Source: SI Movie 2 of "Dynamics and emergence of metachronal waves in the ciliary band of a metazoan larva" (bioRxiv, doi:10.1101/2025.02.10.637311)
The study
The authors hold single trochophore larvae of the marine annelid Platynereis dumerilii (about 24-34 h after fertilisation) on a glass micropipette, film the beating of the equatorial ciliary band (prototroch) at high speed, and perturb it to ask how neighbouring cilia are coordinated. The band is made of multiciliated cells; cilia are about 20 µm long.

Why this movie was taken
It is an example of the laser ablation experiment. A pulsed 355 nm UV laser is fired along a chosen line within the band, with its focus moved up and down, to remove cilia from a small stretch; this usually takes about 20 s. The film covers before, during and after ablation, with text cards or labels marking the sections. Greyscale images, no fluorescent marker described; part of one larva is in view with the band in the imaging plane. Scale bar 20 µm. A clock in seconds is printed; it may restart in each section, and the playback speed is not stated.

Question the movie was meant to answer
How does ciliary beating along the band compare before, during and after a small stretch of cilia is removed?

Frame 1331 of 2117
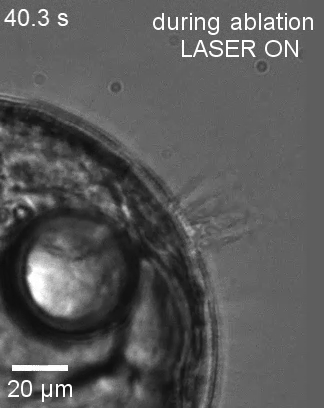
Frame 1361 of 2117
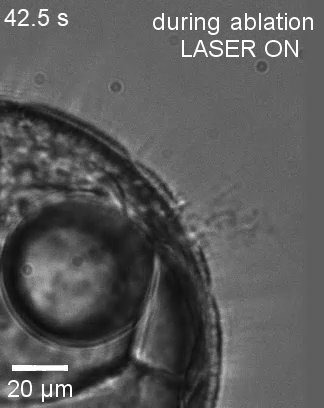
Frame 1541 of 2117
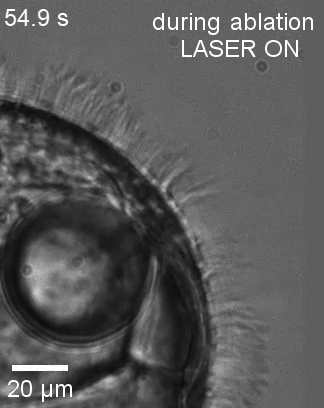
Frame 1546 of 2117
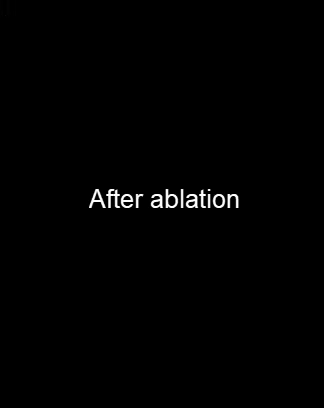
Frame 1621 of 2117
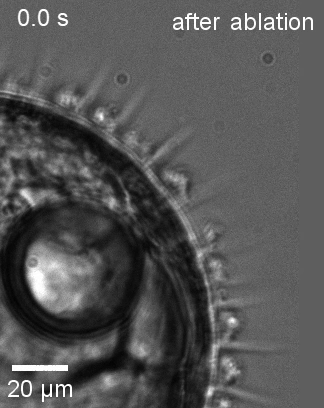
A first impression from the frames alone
After closure the cilia move in broad shared postures, roughly cell by cell, before metachronal order is seen. At 48.6 s fine, nearly full-length shafts stand along the whole arc. At 52.4 s the upper arc and lower flank are crumpled while parts of the injured cell still have erect shafts. By 54.9 s broad groups of cilia curve together on the upper arc and lower flank. None of these views has the alternating tufts and bundles seen before and after. This may be an intermediate state in which cilia within a cell move nearly in unison, with phase differences mainly between cells, and the metachronal gradient develops later. That would separate the switch to motility from the spatial ordering of phase. Sampling is too sparse to tell slow unison beating from aliased fast beating, and the focal plane differs somewhat from the wave sections.

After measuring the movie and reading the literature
After laser arrest, cilia move without a wave
In one worm larva, for the last seven seconds of the laser section, cilia moved again in broad shared postures, and the ~15 µm travelling wave present in 113 of 114 frames before and 123 of 123 after was detected in only 1 of 26.

The decisive tests for the first reader's interpretation cannot be made: there is no high-speed recording of these seconds, the return of the wave is not filmed, and no second laser-on movie exists. The one spontaneous closure (S4) goes against a necessary unison stage: beating enters each visible cell as a front from one end and wave bands follow almost at once.

What is there is a real loss of wave during renewed movement, in one larva. The band is mostly arrested during laser firing. From 48.0 s cilia stand erect along the arc (1449), fold flat again (1453), form a half-height fringe over the flanking cells (1497-1521), and stand erect on the flanks while the ablated cell lies folded (1529). The ~15 µm wave is detected in 113/114 frames before, 123/123 after and 1/26 in this window.

Is the movement in unison? Partly. Points half a wavelength apart, opposed in the wave, are positively correlated in 4 of 4 segments, with intervals above zero in 3. Shared variance rises clearly in 3 of 4. But about half or more of the variance is unshared, correlation vanishes in 2 of 4 segments in the middle third, and arrested frames also give positive values, though at much smaller amplitude. Adjacent groups are uncorrelated on average, yet the two non-adjacent flanking cells covary (0.64), which does not fit wholly independent cells.

Artefacts: matched sparse sampling and moderate blur keep the wave. Averaging frames, like a long exposure, reproduces the statistics in the ablated cell's pieces but not in the flanking cells, where it gives near-zero correlation and far smaller swings. A different tier in focus remains possible.

The state shows no trend to wave order within the window, so 'before metachronal order' rests on a separate clip after an unstated gap. My preferred cause, a flickering arrest signal under laser stimulation, is inference, helped by published calcium control of arrests.

The source paper is close. Fig. 5 reports recovery over 5-10 beats, near-simultaneous restart in some cells, and shows a several-second spell of low coordination. Figs 3, 4 and SI 4 show ablation results but not the laser-on period. Searches found no such laser-on state; Volvox phase defects are a distant relative.

Verdict: observation sound for two flanking cells in one larva; the intermediate-stage interpretation is only partly supported.

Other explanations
1. Fast near-unison beating of each cell, a synchronous mode, about 20%. For: shared variance in 3/4 segments. Against: 48-65% of variance is unshared, the middle third loses correlation in 2/4, and non-adjacent cells covary. Aliasing leaves it open.

2. Focus or another tier of cilia, about 12%. The late plane differs (droplet SD 42 against 59). Blurring before frames: 4 px plus noise keeps 92% wave frames, 6 px keeps 59%; shafts are sharp late. Blur cannot imitate another tier. Frames 741-757, near the wave plane, are waveless in 5/5 but mostly arresting, so a weak control.

3. Long exposure averaging a normal wave, about 10%. Against my reading: averaging 2 or 3 before frames cuts wave frames to 55/112 or 26/111 and, in the two ablated-cell pieces, gives correlation and shared variance as high as late (avg3: 0.48, 0.62; 0.53, 0.68). In the flanking cells it does not (avg3 -0.03, 0.11), and segment-mean SD is 0.31, 0.56 against late 1.32, 1.52. Late frames have sharp shafts and alternate erect and flat; noise is unchanged. So the case rests on the two flanking cells.

4. Direct laser damage or heating disordering the cilia, about 8%. Waves are back in the after clip in the unablated cells; untested otherwise.

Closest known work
Nearest, opened: the source preprint 10.1101/2025.02.10.637311. Same larva type, closures, near-simultaneous restart in some cells, and a several-second low-coordination spell in Fig. 5B-C. Left as new: a ~7 s spell of large shared movements with the wave in 1/26 frames, at the end of laser firing, in one larva.
PMC5531833 (passages opened): arrests track rising calcium; cilia 'resume their metachronal beating' when it falls; no waveless interim of prototroch cilia in passages read.
PMC7017327 (passages opened): review of closures, no such state in passages read.
PMC4528573 (passages opened): Volvox waves interrupted by phase defects with partial synchrony; different system, no arrest.
PMC9940908, PMC10556628, PMC7616080, PMC7017328: search entries only, not opened.

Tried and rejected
Sparse sampling: rejected by 26-frame subsets. Blur: largely rejected. Time averaging: rejected for the flanking cells, not for the ablated cell from statistics alone. Correlation alone as evidence of unison: rejected, since arrested frames and the S4 restart front also give positive values (S4 0.09-0.45 over 0.2 s; the cell at 72-90 deg had a poor lag and is unused). A trend to wave order within the late window: looked for, not found (pooled half-wave correlation 0.33 in the first half, 0.48 in the second). Beat frequency: not measurable.

